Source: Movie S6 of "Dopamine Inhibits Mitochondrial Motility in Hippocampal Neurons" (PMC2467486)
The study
The authors grow hippocampal neurons from embryonic day 18 rats, film their mitochondria by time-lapse fluorescence microscopy, and test what dopamine, serotonin and drugs acting on dopamine receptors do to mitochondrial movement.

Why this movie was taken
It is the "after" half of a before/after pair (the "before" half is Movie S5). The culture has been given bromocriptine (5 µM), a dopamine D2 receptor agonist, with no added dopamine. Green is MitoEYFP, delivered by lentivirus, which labels mitochondria. The study films axon segments; the blue lines are drawn on and are not explained, but probably outline the segment analysed. Single panel, widefield, 63× oil objective, one frame every 30 s. The printed clock (h:min:s) runs from 00:00:00 to 02:29:27, although the caption says two hours. There is no scale bar; the paper gives about 0.10 µm per pixel for the original images, but this movie may have been resized.

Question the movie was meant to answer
How do the labelled mitochondria behave over time while a D2 receptor agonist is present?

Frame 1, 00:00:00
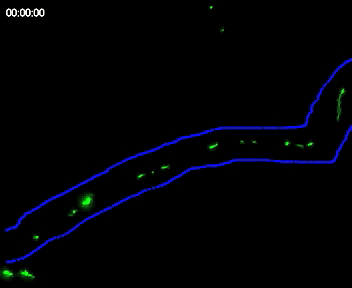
This hippocampal axon carries its mitochondria as separate organelles strung along one thin process, where they supply ATP and buffer calcium far from the cell body. MitoEYFP shows only the mitochondria, so the axon's membrane and microtubule tracks are inferred from their alignment. In other work on neurons, kinesin-1 carries mitochondria outward and dynein carries them back, both coupled through Miro and TRAK adaptors, while anchors such as syntaphilin hold many in place; at any moment most axonal mitochondria are usually parked.

Bromocriptine tests whether D2 receptor signalling alone shifts that balance. D2 receptors couple to Gi/o, lowering cAMP, and can also act through Akt and GSK3, kinases that could plausibly reach the motors or their adaptors. The drug is already present, so its effect must be judged against the "before" movie.

At this moment roughly a dozen mitochondria lie within the outlined segment, mostly short rods and dots with long gaps between them, as is typical of axons. One near the turn is a long thread, and one much brighter body is probably a cluster or a swollen mitochondrion, perhaps at a varicosity. A few labelled mitochondria outside probably belong to other neurites. A single frame cannot show which are moving, or which end faces the soma.

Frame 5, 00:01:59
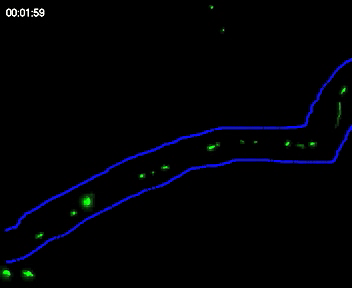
Most of this axon's mitochondria stay parked over these two minutes, while several change shape or creep a short way. Their order and spacing barely alter, and none makes a long run, which suggests that most are anchored or that their motors are not engaged.

The mitochondrion nearest the lower end creeps toward the bright body, lengthening along the axon as it goes. It moves further than the slight drift shared by the field, but far more slowly than the sustained motor runs known from other axons, so motors may be pulling against a tether or working only briefly.

Near the turn, the long thread extends toward the bend and a gap opens below its bright tip. The mid-axon rod also resolves into two unequal parts. Either could be Drp1-driven fission, but overlapping mitochondria sliding apart, or a thin bridge too dim to see, would look the same. The pair beside the bright body draws together into one compact spot, which does not prove fusion. None of this can yet be credited to bromocriptine.

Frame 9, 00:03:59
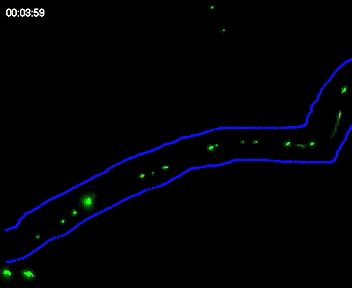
The mitochondrion near the lower end separates into two, and one part makes the first clear run in this axon. It first draws into two lobes. Within about half a minute, the leading part then jumps toward the bright body and stops just short of its compact neighbour, leaving a smaller, dimmer remnant behind. This fits the earlier idea of motors pulling against an anchor: Drp1-driven fission probably released the mobile part, though two touching mitochondria parting would look the same. The slow lead-up and abrupt run suggest motors working freely once the load was gone. Without knowing where the soma lies, kinesin and dynein cannot be told apart.

Near the turn, the long thread slides slowly toward the bend, both ends shifting the same way, widening the gap to its former bright tip. That is net transport, beyond simple stretching.

The other mitochondria remain parked, so transport is still possible under bromocriptine, but one run says nothing about whether the drug promotes it.

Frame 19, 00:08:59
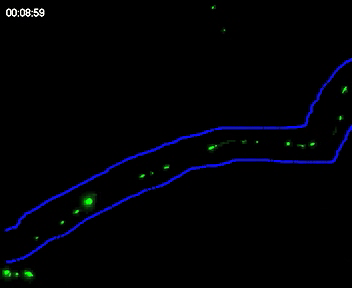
The axon now shows sustained transport past parked mitochondria: the dim part of the long thread leaves its bright end at the turn, rounds the bend and travels toward the lower end, nearing the mid-axon bright mitochondrion. The bright end and a faint piece stay behind, so fission or separation of overlapping mitochondria are both possible.

The thread slows among the three mitochondria beyond the bend, where overlap obscures it, then jumps to the next pair by 00:08, barely moves there for almost half a minute, and jumps on. Crowding or a brief tether could cause both lags, because the open stretches between them are crossed within single half-minute steps. Its neighbours barely shift, so tracks stay usable while most mitochondria remain anchored, and passing contact need not mean fusion.

This run opposes the earlier one. If this axon's microtubules have the usual uniform polarity, one direction is kinesin-driven and the other dynein-driven, so bromocriptine has not abolished either. Outside the segment, a small mitochondrion appears between two bright bodies and shifts back and forth, perhaps as opposing motors alternate.

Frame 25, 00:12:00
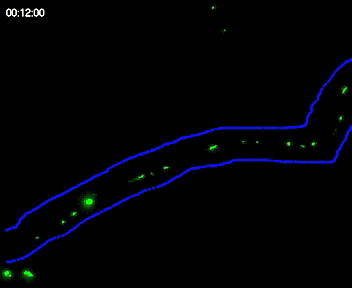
The travelling thread keeps its direction and passes four more parked mitochondria, so this is a processive run with uneven speed. While level with the mid-axon bright mitochondrion it drops to roughly half its pace, then quickly crosses the open stretch beyond. Among the next three it slows to short steps, and by 00:12:00 its dim leading end emerges on the side facing the bright body. It has now slowed at every resident cluster and also at a single mitochondrion, which strengthens the crowding or brief-tether idea. Sites holding mitochondria may also be places where local calcium or ADP slows motors, which is a guess.

The three residents keep their places and stay separate as the thread passes, arguing against lasting fusion. Nearer the lower end, two neighbours step toward each other in the last half-minute: the one beside the bright body slips away from it, while the next one down moves toward it. They move in opposite directions, so this is not field drift; short motor-driven steps or recoil on tethers would explain it. Outside the segment, the small shuttling mitochondrion nears one bright neighbour and then can no longer be told apart, through overlap, fusion or loss of focus.

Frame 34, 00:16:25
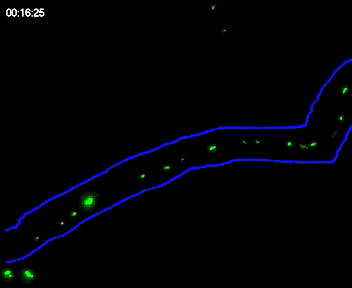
The long run ends, at least for now, at the bright body, where the travelling thread is captured or stalls. It crosses the open stretch in about a minute, then slows sharply as its trailing end draws in over the next minute, and nothing emerges beyond. The bright body's total signal stays about the same, which says little, because the thread carries only a small fraction of it. The body lengthens slightly along the axon by 00:16:25 without clearly growing, and a similar faint extension was there before the thread arrived. Mitofusin/OPA1-mediated fusion and close packing within a cluster therefore look the same here. Another slowdown beside a resident fits crowding, tethering or local calcium arresting the motors.

Meanwhile, the small middle mitochondrion of the three travels the opposite way between about 00:14 and 00:16: it nears its neighbour, passes it and pauses in the gap before the mid-axon bright mitochondrion. The earlier note's three "residents" were therefore not all permanently anchored. With traffic in both directions within minutes, bromocriptine clearly leaves bidirectional transport possible, though most mitochondria remain parked.

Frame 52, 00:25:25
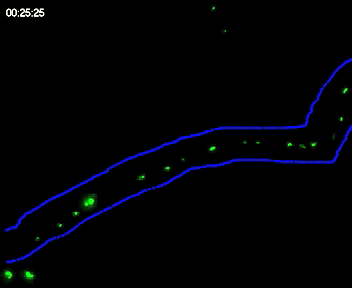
Transport in this axon pauses for nine minutes, with every mitochondrion parked or only creeping, so mobility comes in bouts. The small mitochondrion that had travelled the opposite way stays in its gap, suggesting that its motors disengaged or an anchor caught it. The captured thread does not leave the bright body either.

By about 00:21 the bright body resolves into a larger and a smaller lobe, the smaller toward the lower end. The thread is unlikely to be the new lobe: it was far dimmer than either, and the body already had an uneven, two-part outline at 00:00:00 before rounding up. Closely packed mitochondria rotating back into view as a pair would explain this best; a division, or a focus change exposing a hidden gap, remains possible. Whether the thread fused stays open.

Below it, two neighbours slowly part, one easing toward the bright body and the other toward the lower end. Between the bright and mid-axon bodies, one mitochondrion late on stretches toward the bright body without leaving, as a tethered organelle under motor pull might. This lull alone cannot show that bromocriptine is suppressing transport, since mitochondria in untreated axons also pause for long periods.

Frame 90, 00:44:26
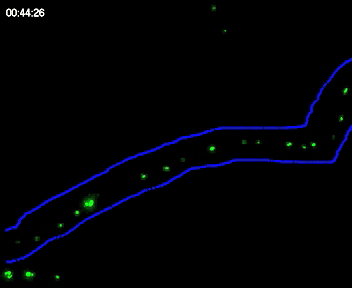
Long-range transport remains quiet in the middle of this axon, but a new mitochondrion enters at the lower end. It appears faintly at about 00:26, wavers back and forth near the edge of the segment for five minutes, then moves decisively toward the bright body between about 00:31 and 00:33 and parks short of the first resident. Such wavering before a committed move suggests opposing motors taking turns, or repeated brief tethering, before one direction won.

The mitochondrion that had stretched toward the bright body stretches furthest around 00:29 and becomes compact by about 00:32, its centre shifting back. The pulling end probably lost its motors and recoiled toward an anchor, so the stretch was not the start of a run. The bright body keeps two lobes as they change shape, consistent with adjacent mitochondria rearranging, though a hidden connection remains possible.

Outside the segment, a small mitochondrion emerges from a bright neighbour, separates by about 00:34 and soon stops. It could be the earlier shuttling one slipping through, or a fission product. Under bromocriptine, then, movement still comes in short bouts between long stops; whether the drug changes their frequency needs the "before" movie.

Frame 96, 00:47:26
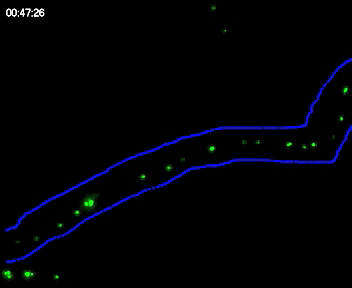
This axon's mitochondria stay parked for almost all of these three minutes, so the lull in long-range transport continues under bromocriptine. The exception is the middle of the three mitochondria between the bright and mid-axon bodies. It holds still until about 00:46:30, then in the last minute nudges toward the mid-axon body, slightly closing on the small dim one ahead, while its other neighbour barely moves. The shift is no longer than the organelle itself, though larger than the field's slight drift, and its shape hardly changes. A brief motor pull on a tethered organelle would explain it, and so would wobble about an anchor; two frames cannot separate them.

In the bright body, the two lobes look separated by a clearer gap only in the final frame, so this is better read as a momentary shift or a change of sharpness than as a lasting separation. The pair has stayed side by side throughout, which fits closely packed mitochondria but does not exclude a thin, dim bridge. The mitochondrion that entered at the lower end has not resumed its advance, so its stop now looks like a longer pause.

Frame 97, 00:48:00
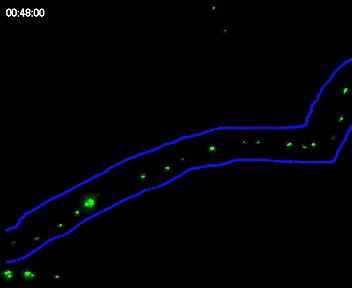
This axon remains in its lull over this half-minute, but the faint mitochondrion nearest the lower end shifts away from the bright body, while its neighbours hold position. The step exceeds the jitter of the parked mitochondria, so it is probably a brief motor-driven displacement. This is the mitochondrion that entered earlier and had stayed put for about a quarter of an hour, so it has reversed. Opposing motors may still have been attached, in which case it was paused rather than firmly anchored. One step does not establish a run.

The middle mitochondrion of the three slips back toward the bright body, losing about half of what it had gained or more. Its earlier nudge was therefore not the start of a run, and a tethered organelle wobbling about its anchor is enough to explain both.

The two lobes of the bright body touch again. Their contact does not show fusion, just as the brief gap did not show separation, because image sharpness also differs between these frames.

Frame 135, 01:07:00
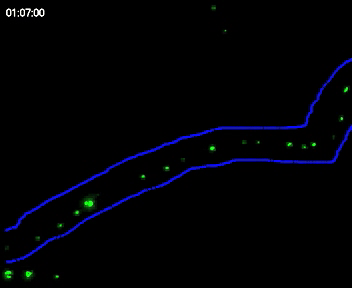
This axon's mitochondria stay almost entirely parked for 19 minutes, making this the longest lull so far under bromocriptine. Order and spacing hold from the turn to the lower end, so stable docking probably dominates over motor pull.

The faint mitochondrion nearest the lower end continues away from the bright body for only about another minute, stops by 00:49, and afterwards creeps slightly further by 01:07. Its last step therefore belonged to a short bout of transport lasting a minute or two, again ending in a pause short of its starting edge.

The bright body's two lobes stay in contact but swing from oblique to side by side, the smaller remaining the smaller. Closely packed mitochondria rolling around each other would explain this, and focus could alter their apparent outlines. Outside the segment, a small lobe on the side of one bright body is drawn in and can no longer be told apart by about 01:01, through overlap or fusion, while the small separate mitochondrion nearby stays put.

A lull this long could reflect the drug, ageing of the culture under imaging, or ordinary intermittent transport.

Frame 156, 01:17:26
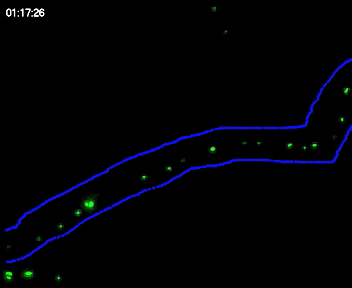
This axon's mitochondria remain docked for another ten minutes, extending the lull under bromocriptine to almost half an hour without a clear bout of transport. Allowing for the slight drift shared by the field, those from the turn to the mid-axon body keep their order and spacing.

The exception is again the middle mitochondrion between the bright and mid-axon bodies. It edges toward the dim one ahead at about 01:10, wavers, and closes a little further by 01:17. A weak motor pull against a loose tether would explain this, but so would slack around an anchor, and the total shift is no more than the organelle's own length, far too small to be a run.

The bright body's two lobes stay paired, with a faint divide between them. Such lasting association without blending into one shape suggests packed neighbours, though a hidden bridge remains possible. Outside the segment, a lobed bright body looks flattened at 01:17:26; rearrangement of clustered mitochondria or a focus change could cause this.

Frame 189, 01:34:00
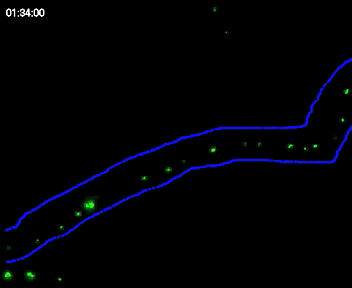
This axon's mitochondria stay docked for another 16 minutes, so bromocriptine has now been accompanied by more than 40 minutes without a clear run. After allowing for the small drift shared by the field, the chain from the turn to the mid-axon body keeps its order and spacing, as stable anchoring or disengaged motors would predict.

The dim third mitochondrion below the bright body edges away from it, mainly between 01:20 and 01:23, then barely moves. That is probably a brief motor pull that soon failed or met a tether. The middle mitochondrion between the bright and mid-axon bodies eases slightly back by 01:26, so its "new place" in the last note was not secure; slack around an anchor now explains its repeated small shifts better.

The bright body keeps two touching lobes, still without blending. Outside the segment, the flattened body is compact again by 01:20, so its flattening was transient and says little about lasting remodelling.

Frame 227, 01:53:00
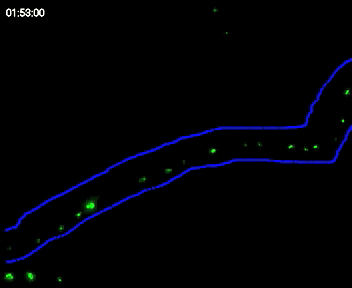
This axon's mitochondria remain docked for another 19 minutes, so under bromocriptine it has now gone about an hour without a clear run. After allowing for slight field drift, those from the turn to the mid-axon body keep their order and spacing.

The mitochondrion on the mid-axon side of the bright body is the exception: at about 01:41 it shifts abruptly toward that body by about half its own length or a little more, stays there for several minutes, and then partly eases back. It was pulled the same way earlier and recoiled, so this may repeat a motor pull against a persistent anchor. From about 01:45 its signal also spreads and fades, but its neighbour dims too and spreads a little, so focus, bleaching or compression probably contributes and the spreading is weak evidence for stretching.

In the bright body, the smaller lobe swings toward the lower end between about 01:42 and 01:44:30 and is back beside the larger by 01:45. That reversible motion suggests closely packed or loosely linked mitochondria shifting locally, without either leaving. Docking evidently restrains travel without freezing shape.

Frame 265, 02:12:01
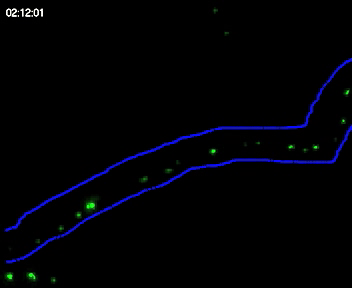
Docking in this axon is not irreversible. The small dim mitochondrion just before the mid-axon body had barely moved since its run ended around 00:16, but between about 02:10 and 02:12 it shifts toward the bright body, back the way it had come. Neighbouring mitochondria hold still, so this is more than field drift. Opposing motors, or newly recruited ones, probably engaged after its anchor loosened. It has covered only a short distance, so this may be a brief step rather than the start of a run.

The mitochondrion that had shifted toward the bright body eases back to its former position by about 02:05, which fits recoil toward a persistent anchor; its outline stays blurred, as does its neighbour's. The bright body keeps its two touching lobes. Outside the segment, a small mitochondrion steps toward its bright neighbours between 02:05 and 02:09, then stops.

Transport machinery can therefore still move at least one mitochondrion after two hours in bromocriptine, so the long lull is not a complete loss of motor capacity. Several dim mitochondria fade further, probably through bleaching or defocus.

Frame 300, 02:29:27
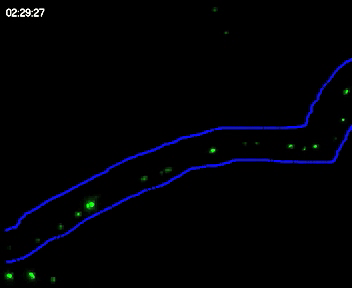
The small dim mitochondrion continues toward the bright body and passes its neighbour, reversing its run from the first quarter-hour, so its last step began a short bout of transport. It comes close to the neighbour by 02:13, fades from sight between about 02:14:30 and 02:16, shows beside it and merges with its outline until about 02:19:30, appears on the opposite flank around 02:20 to 02:21, and sits beyond it from about 02:22. There it parks again, still close by. The delay fits crowding or brief tethering, and its separate re-emergence argues against lasting fusion, although the interruption means a fragment shed by the neighbour would look similar. Opposing motors probably drove the two trips, if the microtubules share one polarity.

The mitochondrion nearest the bright body on this side holds its position and stays blurred to the end, so nothing further can be read from its shape. The bright body keeps its two lobes, and the others stay docked.

Under bromocriptine, this axon thus shows an early burst of bidirectional runs, then mostly long docking with rare, short bouts. Whether the drug lowers or raises motility requires the "before" movie and other axons.

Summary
This axon keeps most of its mitochondria docked along one process, with a few released at a time for short trips. In other neurons, kinesin and dynein drive such trips and anchors such as syntaphilin oppose them (PMC4930613); MitoEYFP shows none of these molecules here. Transport is busiest early. By 00:04 a mitochondrion near the lower end divides or separates, and one part runs toward the bright body. From about 00:04 to 00:14 the dim part of the thread near the turn rounds the bend, passes resident mitochondria and stops at the bright body. A small mitochondrion travels the opposite way between 00:14 and 00:16. Short bouts then continue near the lower end (about 00:26–00:33 and 00:47–00:49), but from then until about 02:10 the axon shows mainly creeping, small shifts and recoil. Between 02:10 and 02:22 the small mitochondrion probably reverses its early trip. The bright body, two-part at the start and rounded by 00:12, shows two lobes again from about 00:21.

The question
The movie answers it for one axon. With bromocriptine present, most labelled mitochondria stay docked, a few move in either direction in short bouts, and long runs are confined to the first quarter-hour. Movie S5 shows what appears to be the same axon before the drug, and it is much busier: long runs in both directions cross it repeatedly for over an hour. In the first 20 minutes of bromocriptine the amount of moving signal is similar to that; afterwards it is roughly ten times lower. This fits D2 signalling favouring docking after a delay. However, in Movie S5 the traffic had already thinned to about a third during its last 40 minutes, although heavier compression there may hide faint organelles. Light stress, culture ageing or chance could therefore explain part of the decline. Separating them needs vehicle controls filmed equally long, a D2 antagonist given with the agonist, and many axons.

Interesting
1. The mid-axon rod shortens to about half its length between 00:00 and 00:44 and stays compact; its neighbours toward the bright body shorten less, while those near the bend barely change. Its width hardly grows, so simple swelling or general defocus is unlikely. Parts sliding over each other, contraction, fission or light stress could cause it. I am fairly sure of the shortening, not of its cause. Test with vehicle and reduced-light controls, z-stacks, a membrane-potential dye and Drp1 inhibition.

2. The travelling thread slows each time it meets resident mitochondria, in clusters and at a single one, crosses the open stretches quickly, and then stops at the bright body (00:05–00:14). Docking sites might arrest motors through local calcium, ADP or crowding. Confidence is moderate to good for the slowing, low for the mechanism. Test with calcium and ATP sensors, synaptic markers and calcium-insensitive Miro.

3. One mitochondrion beside the bright body stretches toward it and recoils (about 00:23–00:32), and later shifts the same way and eases back (about 01:41–02:05), suggesting motor pull against an anchor. Confidence is moderate for the first event and lower for the second, when it and its neighbour both blur and dim. Test with faster imaging, labelled syntaphilin and syntaphilin knockdown, which should turn such pulls into runs.

